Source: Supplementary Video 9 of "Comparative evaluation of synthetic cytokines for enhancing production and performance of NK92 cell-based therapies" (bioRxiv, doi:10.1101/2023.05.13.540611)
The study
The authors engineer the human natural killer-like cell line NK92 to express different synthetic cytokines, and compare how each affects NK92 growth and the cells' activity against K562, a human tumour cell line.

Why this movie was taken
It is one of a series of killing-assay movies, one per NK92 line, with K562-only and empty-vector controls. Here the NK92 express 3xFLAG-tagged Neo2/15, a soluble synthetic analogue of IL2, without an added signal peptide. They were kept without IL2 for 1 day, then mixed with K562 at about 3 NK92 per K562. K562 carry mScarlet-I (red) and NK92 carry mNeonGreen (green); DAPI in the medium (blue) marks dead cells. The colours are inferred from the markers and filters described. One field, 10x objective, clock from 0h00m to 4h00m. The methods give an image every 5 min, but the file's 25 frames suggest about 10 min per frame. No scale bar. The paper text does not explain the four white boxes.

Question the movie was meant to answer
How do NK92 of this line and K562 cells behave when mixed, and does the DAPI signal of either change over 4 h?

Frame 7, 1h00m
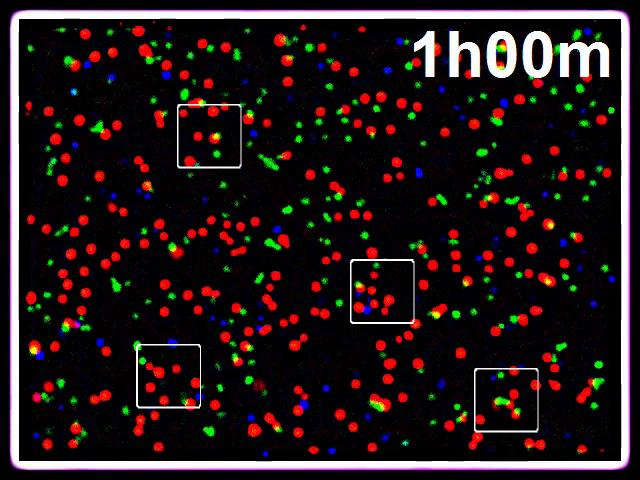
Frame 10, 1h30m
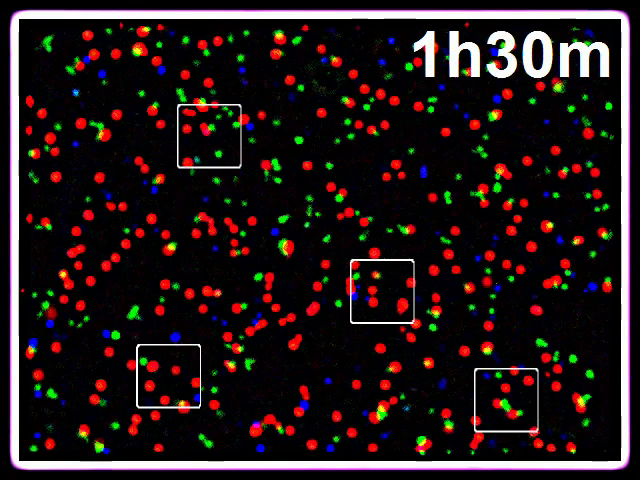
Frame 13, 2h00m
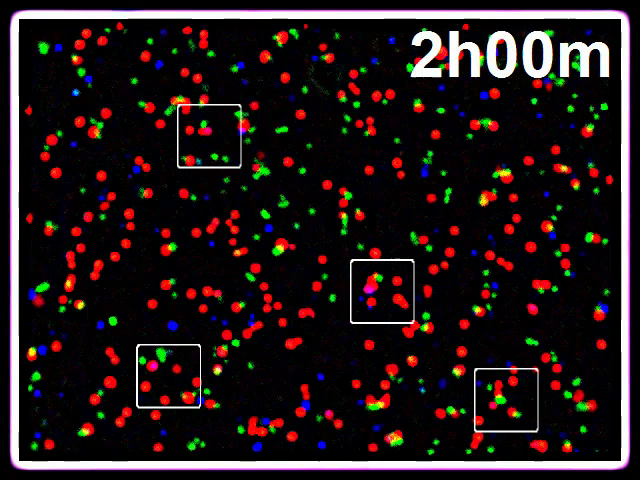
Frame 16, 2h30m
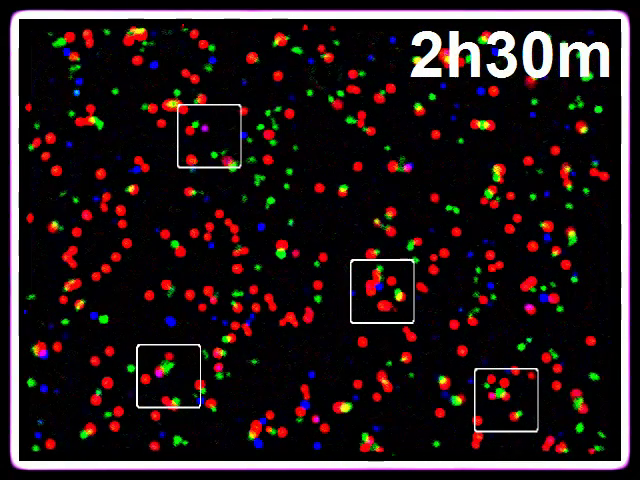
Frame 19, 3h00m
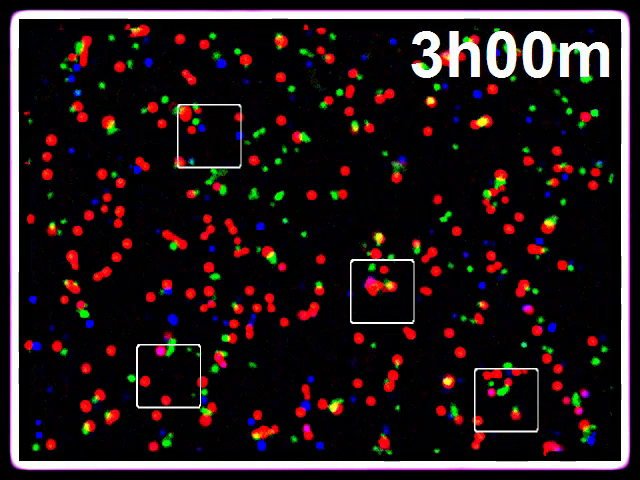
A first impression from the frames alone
One member of a long-lived NK92 doublet becomes DAPI-positive just after the two separate, with no K562 touching it. Seen: two NK92 appear to travel as one elongated doublet from about 0h50m to 2h20m. They loosen at 2h30m and lie apart at 2h40m. From 2h50m a small compact body at the position of one of them carries both mNeonGreen and DAPI and stays so to 4h00m, while the other is still DAPI-negative at 2h50m and 3h00m. Inference: this order (long contact, release, membrane failure) resembles a kill of one NK92 by another. Alternatives are a division that yields one non-viable daughter, death from cytokine withdrawal that loosens adhesion, or a chance pair. Fratricide and withdrawal death are both known for NK cells in other work. If repeated, NK92-on-NK92 loss would matter for comparing cytokine constructs, because it could lower effector number without any K562 being involved. The earlier notes do not describe this pair.

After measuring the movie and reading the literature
Towed, already-compact NK92 body slowly becomes dye-permeable
In one pair of green killer cells, the member that ends up dead was already small at 10 minutes and began, weakly, to take in the dead-cell dye before the two parted, so this single event is more likely a cell already dying than one killer cell killing another.

What could not be shown comes first. No test here can tell why the small cell died, and the rate of death in paired against single NK92 was not measured. Everything below concerns one pair.

The first reader saw two NK92 travel as a doublet, part, and one become DAPI-positive afterwards, as in killing of one NK92 by another. The pair and its separation are real, and no K562 touches the small body in the frames measured. Two parts of the description change.

First, the two were unequal from the start. In 14 of 14 attached frames one lobe is clearly smaller (about 2.5 px radius against 3.6 px), and it has nearly the same size after release. It did not visibly shrink during contact. A lone body of similar area lies nearby at 0h00m, but that it is the same body is inferred.

Second, the dye does not wait for release. Blue in the small lobe is flat at 25.5 (SD 5.5) until 1h40m, exceeds mean+3SD in all three frames from 2h00m to 2h20m while the two are joined, and climbs to 225 at 4h00m. This is weak before parting: other small green bodies have a p90 of 44-64 in those frames, and a step of +35 falls at parting itself.

The best reading, about 65%, is a compact, probably already dying NK92 stuck to a live one, then released, with gradual loss of membrane integrity. Several measurements do not help it. Only about 2 of 23 small single green bodies are DAPI-positive at the end, so small size does not mean dying. Dye entry in small against normal single cells was 3 in 410 against 1 in 503 frame-intervals, too few to separate. The small lobe trails in 11 of 15 steps, only 8 of them clearly. A second small body with a slow dye rise lies against a blue object. In the empty-vector movie one pair becomes DAPI-positive in both lobes while joined, whereas one pair in this field, probably from a division, stays negative for 3 h; two pairs cannot settle whether contact matters.

Repeats were not scored systematically; none was seen in the parts checked. DAPI-positive small green bodies occur in v9, v8 and v10 but not v14.

Figure 5 of the source plots K562 only, and the text uses these movies to validate killing. The nearest paper opened reports activated NK cells staying attached to targets for a mean 110 min. What is left as new is a single anecdote. Killing before imaging is not excluded, at about 8%.

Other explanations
1) NK92-on-NK92 killing, about 8%. For: contact of over 2 h followed by death, no K562, largest early dye step at parting; in v8 one pair becomes DAPI-positive in both lobes while joined, so death in NK92 pairs does occur. Against: already compact at 0h10m, gradual rise beginning (weakly) during contact. Killing before 0h10m is not excluded. 2) Small viable NK92 that dies later by chance, about 17%: most small green bodies are DAPI-negative. 3) Division with a non-viable daughter, about 5%: unequal from the first frame and no rounding seen; one same-field pair that looks like a division at (441,198) has similar lobes and stays DAPI-negative for 3 h (1 pair). 4) Display or bleed-through artefact, about 5%: partner and small neighbours keep low blue and the 99th percentile of blue is flat in frames 11-25, but the images are saturated and compressed. 5) Cytokine withdrawal, earlier K562 contact or handling damage are possible causes upstream of the best explanation, not tested. Drift-in of a separate body is not supported by the frame-to-frame track at 10-min spacing.

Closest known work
Nearest opened: PMC3945532 (passages): IL-2-activated human NK cells remain attached to target cells while trying to migrate away, mean 110 min against 14 min for resting cells. Same: a motile NK cell held to another body for 1-2 h. Differs: primary NK and target cells, not a dying NK92. Left as new: only one anecdotal NK92-NK92 case. PMC10086201 (passages): parental NK-92 do not survive 16 days without IL-2; no pair imaging. PMC11720543 (passages): NK-92 debris and death in glioblastoma co-culture, different targets, fixed images. PMC4820656 (passages): NK killing of K562 in microwells; the passages read do not report NK-NK killing. PMC8234557 (abstract only, not opened): antibody-driven NK fratricide.

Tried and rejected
Tests the claim needs: (1) dye onset against release: run, weakly in favour of onset before release. (2) Size before death: run, compact in all attached frames. (3) K562 contact: run, none in the frames measured. (4) Bleed-through/display: run on small and normal green singles. (5) Rate of dye entry in small and normal single NK92: run, inconclusive, too few events; v8 tracks are affected by out-of-focus cells. (6) Rate of dye entry in paired against single NK92: not run; 12 elongated objects listed in v9, 14 in v8, 1 in v10, of which one other v9 pair and one v8 pair were viewed as pairs. (7) Apoptosis marker, nuclear label, perforin block, original 5-min images: cannot be run here. v8 shows a general rise of blue over K562, so its DAPI counts are harder to compare. One script crashed after its main output; the count was redone in a check. No tool calls remained for further tests.

